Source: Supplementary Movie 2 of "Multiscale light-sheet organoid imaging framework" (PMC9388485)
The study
The authors film mouse small-intestinal organoids growing from single cells or few-cell spheres in Matrigel by light-sheet microscopy, then use deep learning to segment nuclei and cells in 3D and to build lineage trees.

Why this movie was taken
It shows the principle of their web-based viewer, which links tree and segmentation. The organoid expresses H2B-mCherry (nuclei) and mem9-GFP (membrane); no drug treatment is stated. Left: lineage tree against time (h, axis 0 to about 75), each track coloured by nuclear volume (colour bar in µm³, yellow small, dark blue large). Right: 3D meshes of segmented nuclei in the same colours, with cell meshes also described, and a cross-section of the denoised, deconvolved recording. In the paper's other movies nuclei are gray and membrane red; this is probably also true here. Stacks were taken every 10 min, 2 µm between slices. Which recording is shown is not stated. There is no spatial scale bar.

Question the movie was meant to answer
How do nuclear number, volume and lineage change as the organoid grows, and how do the meshes compare with the recorded images?

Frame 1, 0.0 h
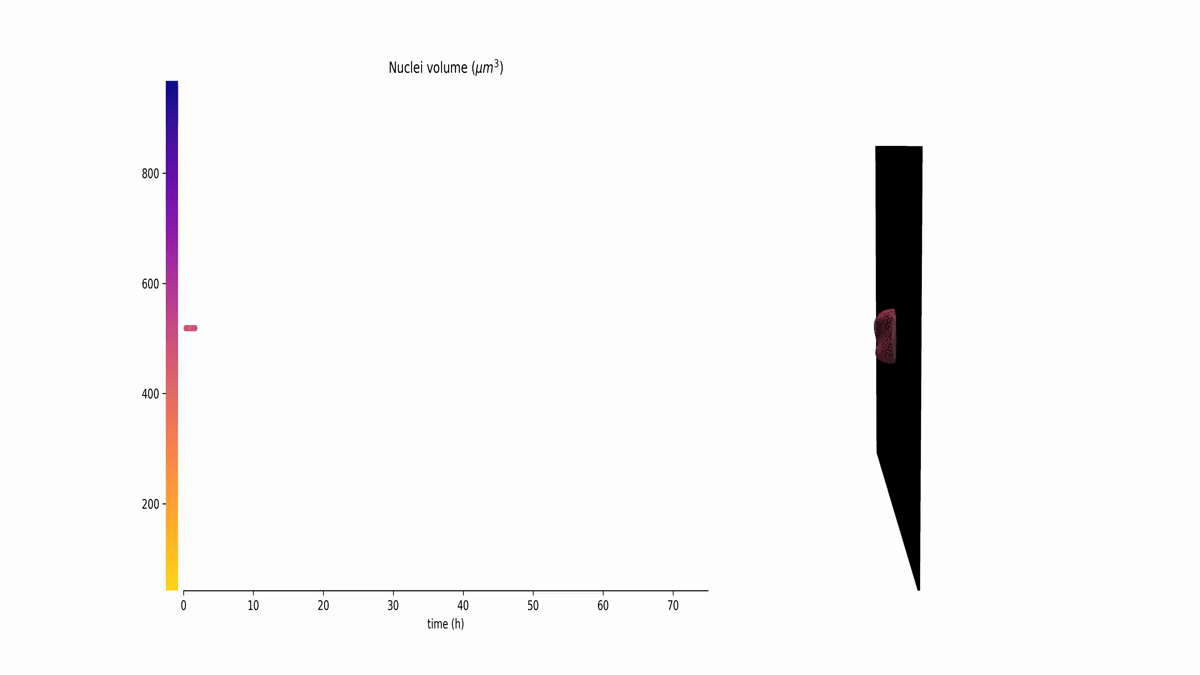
A mouse intestinal organoid is about to be built from what the lineage tree records as one founder cell. In culture generally, a stem or progenitor cell embedded in Matrigel, supplied with niche signals such as Wnt, EGF, Noggin and R-spondin, divides into a small sphere. That sphere polarises, with apical surfaces facing a fluid-filled lumen, and later may break symmetry, when a first Paneth cell appears and helps start a crypt. H2B-mCherry incorporates into chromatin and so marks each nucleus through interphase and mitosis, while mem9-GFP outlines the cells. Segmenting both lets the experiment ask when each cell divides, how evenly its descendants proliferate, and how nuclear volume changes across cycles and generations.

At this moment the founder has not divided: the tree holds a single short, unbranched track, matched by one nuclear mesh, partly hidden by the image plane. The nucleus is large, roughly 450–500 µm³ by its colour code, and its surface looks indented on one side. A large nucleus would fit a cell that is growing and replicating DNA before its first mitosis, but volume alone cannot fix the cycle stage. The indentation may be real nuclear shape or a segmentation effect. No lumen, neighbours or crypt can be judged yet.

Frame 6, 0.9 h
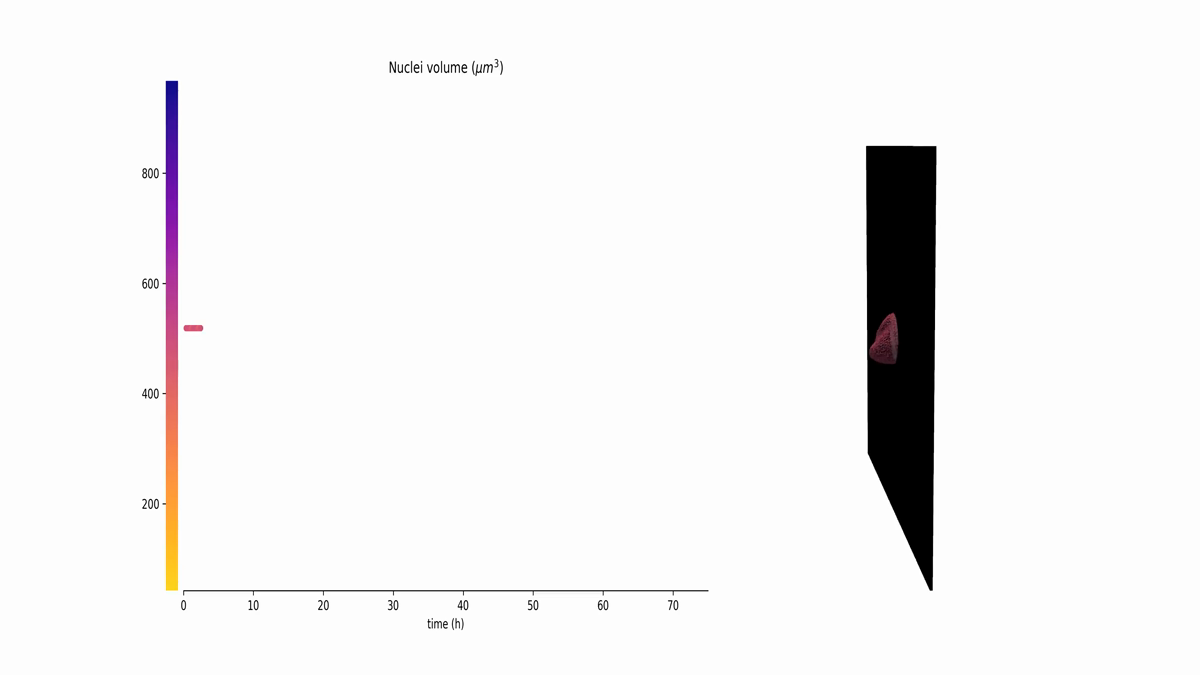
The founder cell is still undivided and most likely in interphase: its track lengthens without branching, and one nucleus keeps nearly the same volume code, about 450–500 µm³. A slight colour shift midway reverses, so it is no evidence of growth or shrinkage. Stem-cell cycles in growing crypts of mature intestinal organoids rarely fall below about 12 h [PMC9708068], so under an hour of steady volume is expected, even in a cell preparing to divide.

The nucleus does look different, going from a blocky, indented outline to a tapered one with a broad lobe at one end. Actin and microtubule forces on the nuclear envelope, or the cell shifting in its matrix, could reshape it this way without changing its volume. The view is also turning and the image plane still hides part of the nucleus, so the real deformation is uncertain.

The newest point of the track lies at roughly 2.3 h on the tree axis, and that of the opening frame near 1.5 h rather than zero.

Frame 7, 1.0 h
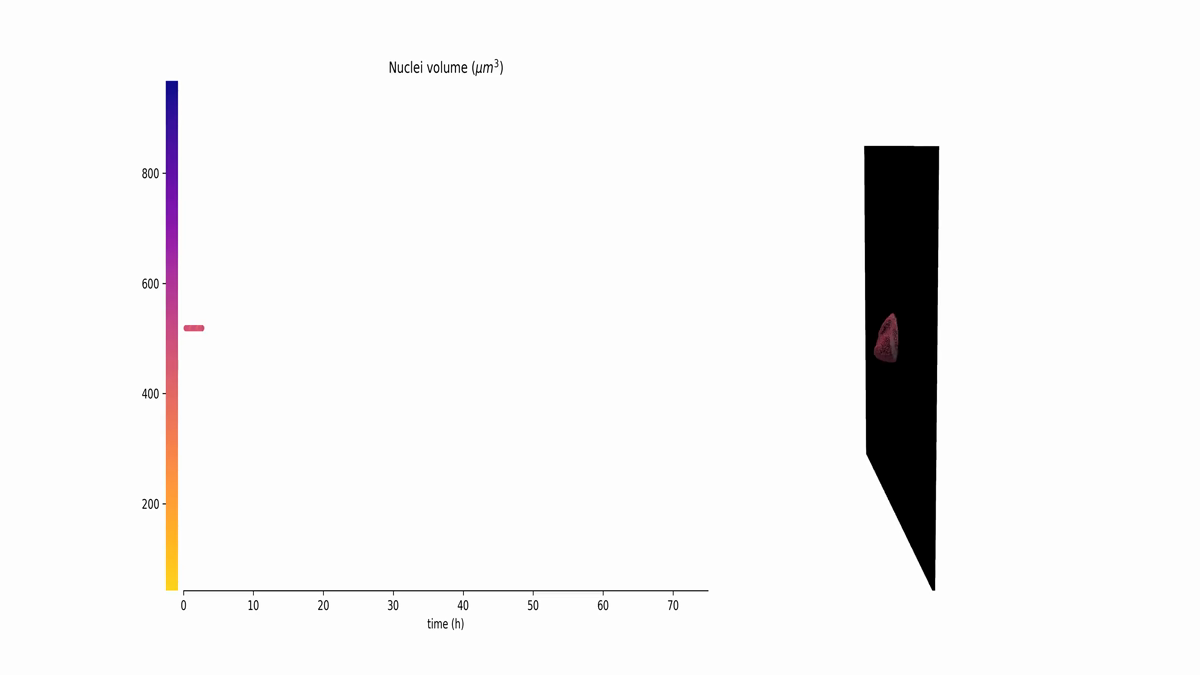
The founder cell remains in what is most likely interphase, and nothing measurable happened over about one 10-minute imaging step. Its single track is still unbranched and its nucleus keeps the same volume code, roughly 450–500 µm³. This steadiness argues against mitosis having begun: as chromosomes condense and the nuclear envelope breaks down, the H2B-marked volume would be expected to shrink sharply, often within one or a few such steps, before the track splits in two.

The nucleus keeps its tapered form, with the broad lobe slightly less prominent. Because the view is still turning and the image plane cuts across the nucleus, this small difference is not evidence of further reshaping. That the taper persists from one step to the next makes a one-frame segmentation error a less likely cause of it, though neither the forces behind it nor the cell's own outline can be seen here.

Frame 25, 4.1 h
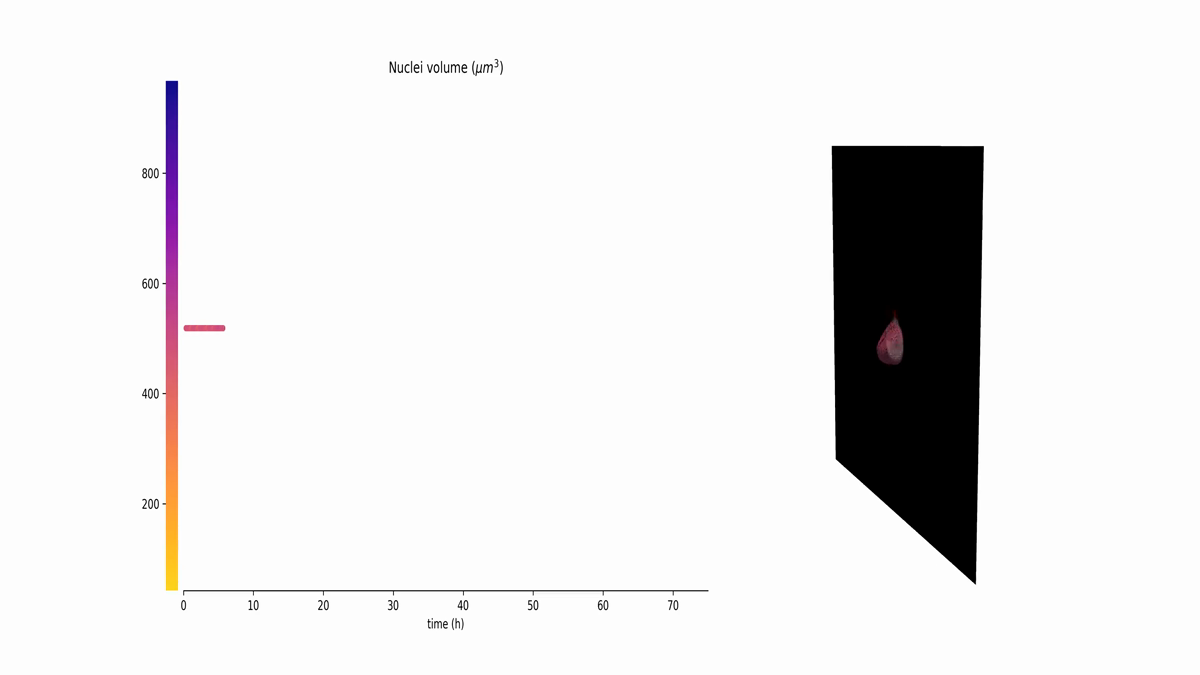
The founder cell is still in what is most likely interphase, now about 5.5 h on the tree axis: its track has lengthened by roughly three hours without branching, and its nuclear volume code stays near 450–500 µm³. With no sustained shrinkage and no split, there is no sign of mitosis. A cell in G1, S or G2 could look like this, since any gradual growth may be too small for the colour scale to resolve.

The nucleus narrows and then broadens again into a teardrop, but with steady volume and a plane that hides a varying part of it, this is not evidence of real swelling.

A faint signal appears just beyond the tapered tip about midway, then weakens. If the recorded membrane channel is shown as in the paper's other movies, this is probably mem9-GFP in a small part of the cell surface or a protrusion there. Cytoplasm drawn out along the taper would fit, but the sectioning angle could also account for it.

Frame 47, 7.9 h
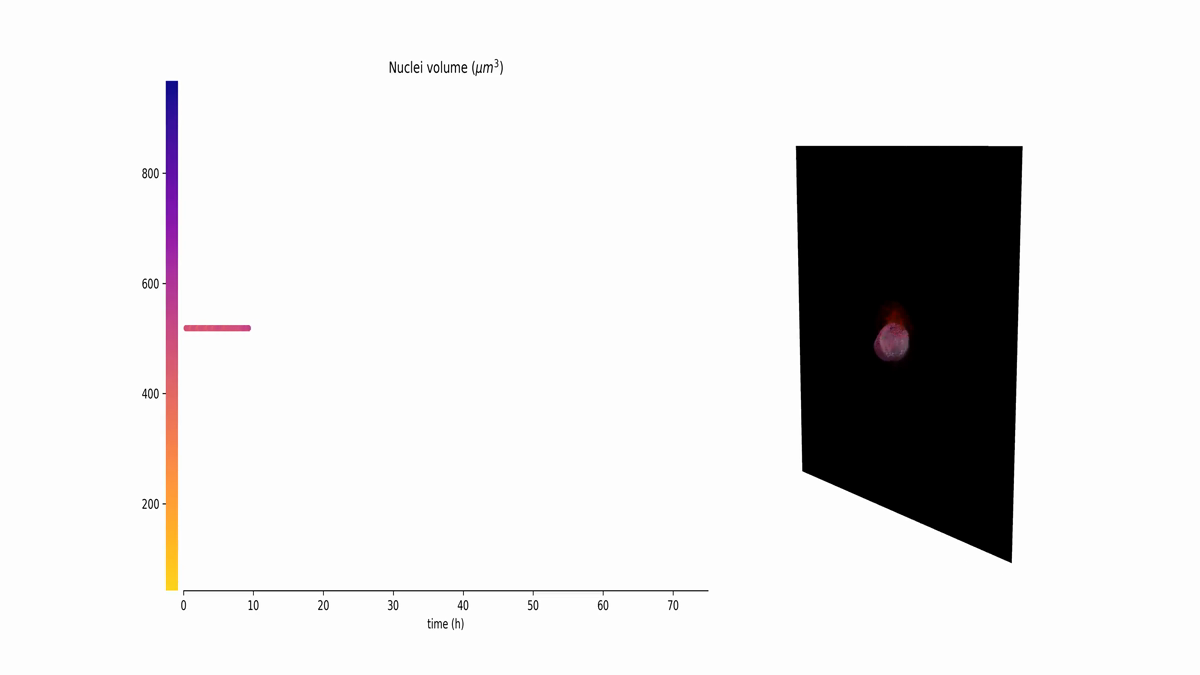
The founder cell is still undivided at about 9.2 h on the tree axis, and in the last hour or so its nucleus has probably begun to grow. The volume code holds near 480–500 µm³ until about 8 h, then darkens to roughly 530 and stays there. The step is small, but it persists through several consecutive points, unlike the earlier flicker. Entry into S phase would fit, though volume alone cannot show DNA replication.

Over the same interval the nucleus goes from a teardrop to a nearly round shape. The pointed end shortens, partly returns, then is gone. Probably the cytoskeletal pull or confinement that drew out the nucleus has eased, though the turning view may exaggerate the change. Rounding alone does not indicate mitosis, and no sharp volume loss accompanies it.

The probable mem9-GFP signal now persists beyond the formerly tapered end, strengthening midway and fading somewhat by the end. Its persistence through several viewing angles makes a sectioning accident less likely. It fits an off-centre nucleus, with more cell body or membrane on that side. An early apical pole or attached debris would also fit, and the signal cannot yet distinguish them.

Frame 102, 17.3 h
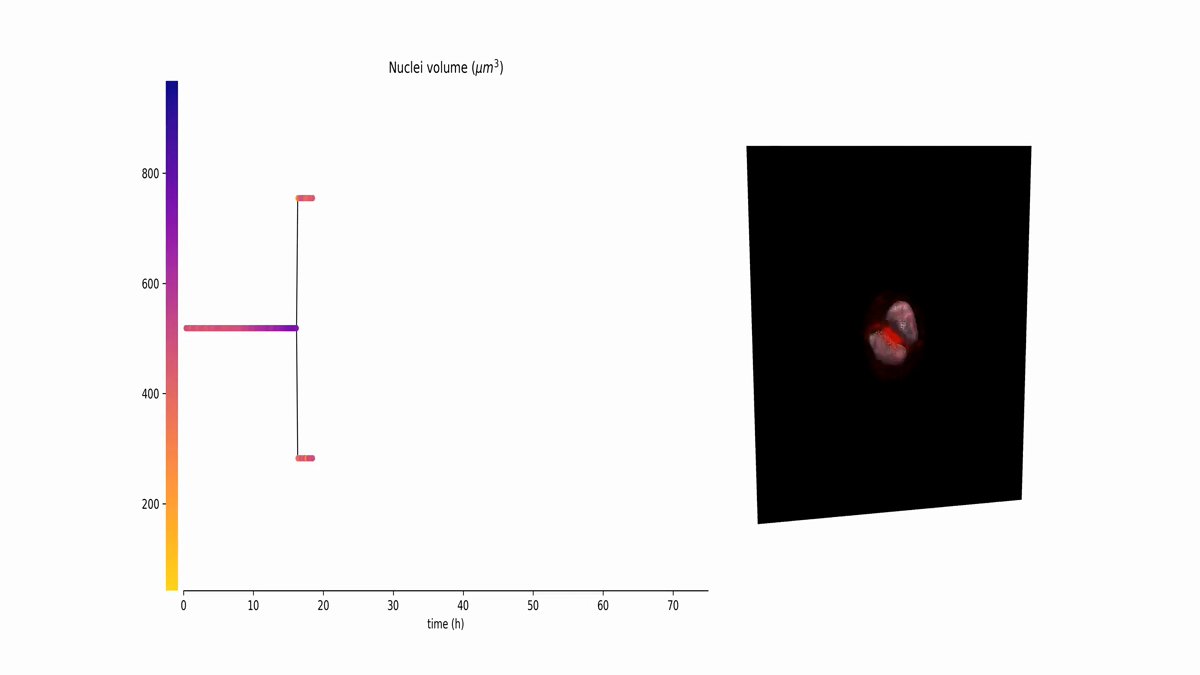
The founder cell has grown through late interphase and completed its first division, at about 16.2 h on the tree axis. Over the preceding seven hours its nuclear volume code climbed from about 530 to roughly 750 µm³, as expected for DNA replication and G2 growth. The track then splits into two sisters. At the first point after the split they are compact, unequal and far apart at opposite ends of the cell, one only about 220 µm³, as expected soon after chromosome separation. Within half an hour both have re-expanded to roughly 400–450 µm³ and then come to lie side by side, so the division is even in nuclear size. No metaphase is resolved, so mitosis was brief relative to the 10-minute sampling.

Before division, the probable mem9-GFP signal grew into a dense mass beside the nucleus, which curved around it. This favours a membrane-rich compartment inside the cell, perhaps Golgi and recycling endosomes, over attached debris. Now the signal is strongest between the sisters. It could be their new contact or, as in other epithelial cysts, apical membrane delivered there to start a lumen, but no cavity is visible.

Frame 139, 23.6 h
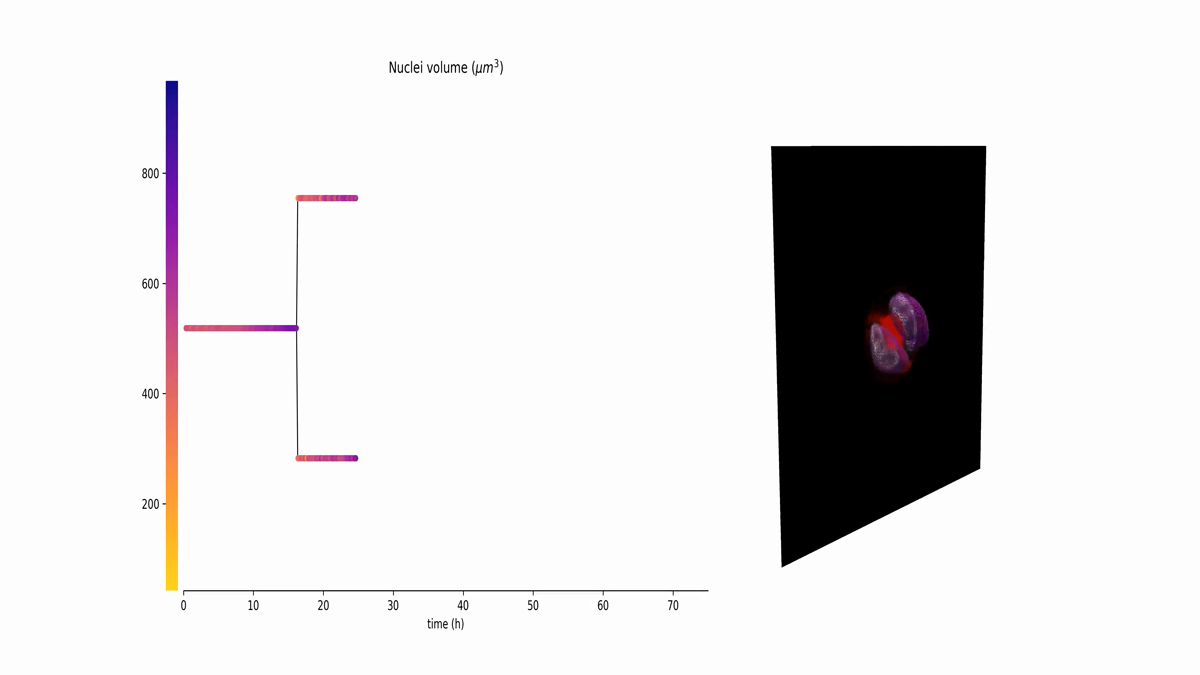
The two sister cells are now growing through interphase, and neither has divided by about 24.5 h on the tree axis. Both nuclei enlarge at a similar pace, from roughly 400–450 to about 550–650 µm³, with step-to-step flicker too large to rank them reliably. The rise starts within a few hours of birth, without the founder's long flat phase. The founder was probably delayed by recovery from isolation, while its daughters move more directly toward S phase and G2.

The strongest probable mem9-GFP signal stays between the sisters, favouring a shared contact or membrane-rich region there, possibly an early apical site. Loop-like membrane outlines appear beside the nuclei in some sections but not at the end. They could be cell borders or vacuoles, so they do not establish a lumen.

The nuclei also change arrangement more erratically than the slowly turning plane, so the pair is probably rotating or rearranging within the Matrigel. Early epithelial spheres in other systems do rotate.

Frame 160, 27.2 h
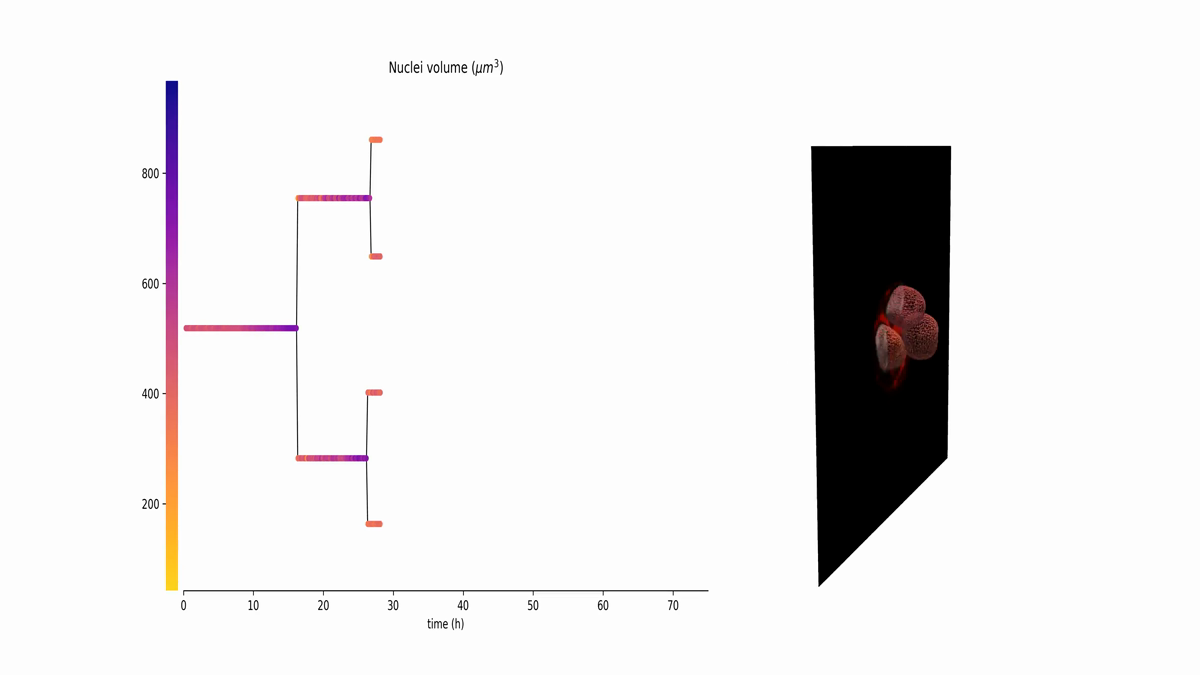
Both sister cells have divided, taking the organoid to four cells in close succession. The lower-branch cell splits first, at about 26.2 h on the tree axis, and its sister follows about half an hour later; in between, a small newborn nucleus sits beside the still large, undivided one. Both mothers reached roughly 680–720 µm³, close to the founder's size at division. That fits growth through S phase and G2, while near-synchrony suggests the sisters inherited similar cycle states and conditions. In crypts of grown intestinal organoids, sister cycle lengths are also strongly correlated [PMC9708068].

Their cycle lasted only about 10 h, shorter than the roughly 12 h or more typical of those crypts, so this young cluster is proliferating fast.

The newborn nuclei begin near 290–350 µm³ and drift toward 340–420, probably as chromatin decondenses and nuclei re-expand. They appear slightly smaller than the previous generation at birth. Three are visible, the fourth presumably hidden by the plane.

The probable mem9-GFP signal spread more widely around the cells during the divisions, then appears between the nuclei again. Shared borders or an early apical site would fit; no lumen is resolved.

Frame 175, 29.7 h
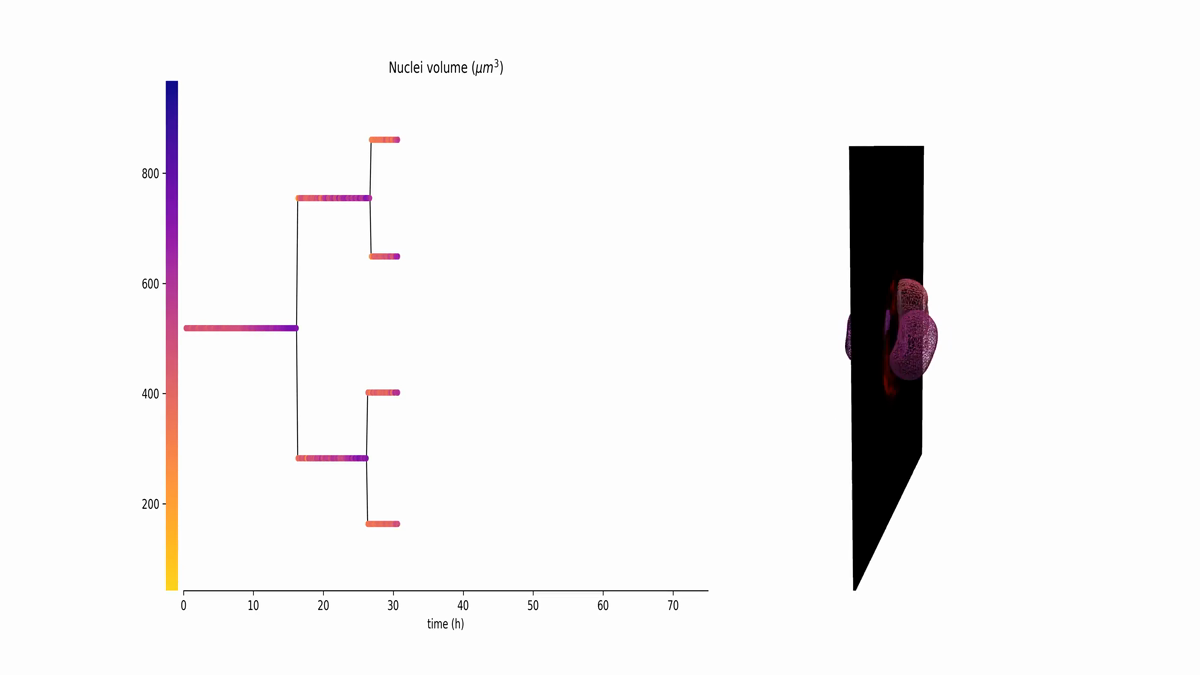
The four cells are still in their third cycle, with no new split by about 30.7 h on the tree axis. For the first two hours their nuclei grow little, staying near 350–400 µm³, as expected in early interphase soon after re-expansion.

Within roughly the last half hour, all four tracks then darken together, and the visible nuclei reach about 500–600 µm³. Cells only about four hours old would not normally pass through S phase so abruptly and in unison, so this is probably not replication-driven growth. Shared osmotic swelling, for instance after a medium change, could do it, but so could an altered recording or segmentation step. Whether the volumes relax or persist will help judge this.

The nuclei keep changing places from step to step, supporting continued rotation or rearrangement of the cluster. The probable mem9-GFP signal remains as a band alongside the nuclei, consistent with cell borders; no lumen is resolved.

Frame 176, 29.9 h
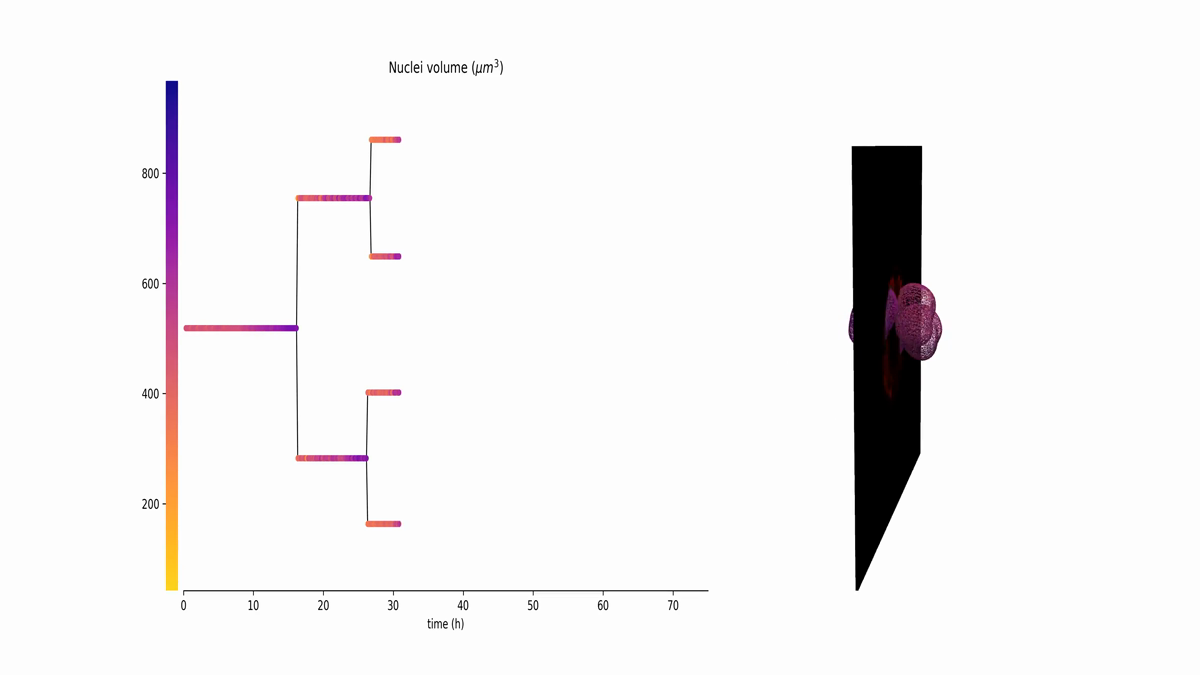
The four cells remain in interphase, and the abrupt shared nuclear enlargement holds for roughly one more imaging step. All four tracks keep their darker ends without splitting, at about 31 h on the tree axis, and the visible nuclei stay near 500–600 µm³. This persistence makes a single-frame segmentation error less likely. It does not separate real osmotic swelling, which cells usually correct over minutes to tens of minutes by volume regulation, from a lasting change in recording or segmentation.

The nuclei sit in a different arrangement: two that were stacked one above the other now overlap with a third behind them, and another nucleus crosses the image plane more fully. A shift this large in about ten minutes exceeds the slow turn of the view, so the cluster is probably still rotating or the cells are shifting within it. The probable mem9-GFP signal is now fainter and split above and below the plane-crossing nucleus, probably a different section of the cell borders, with no lumen resolved.

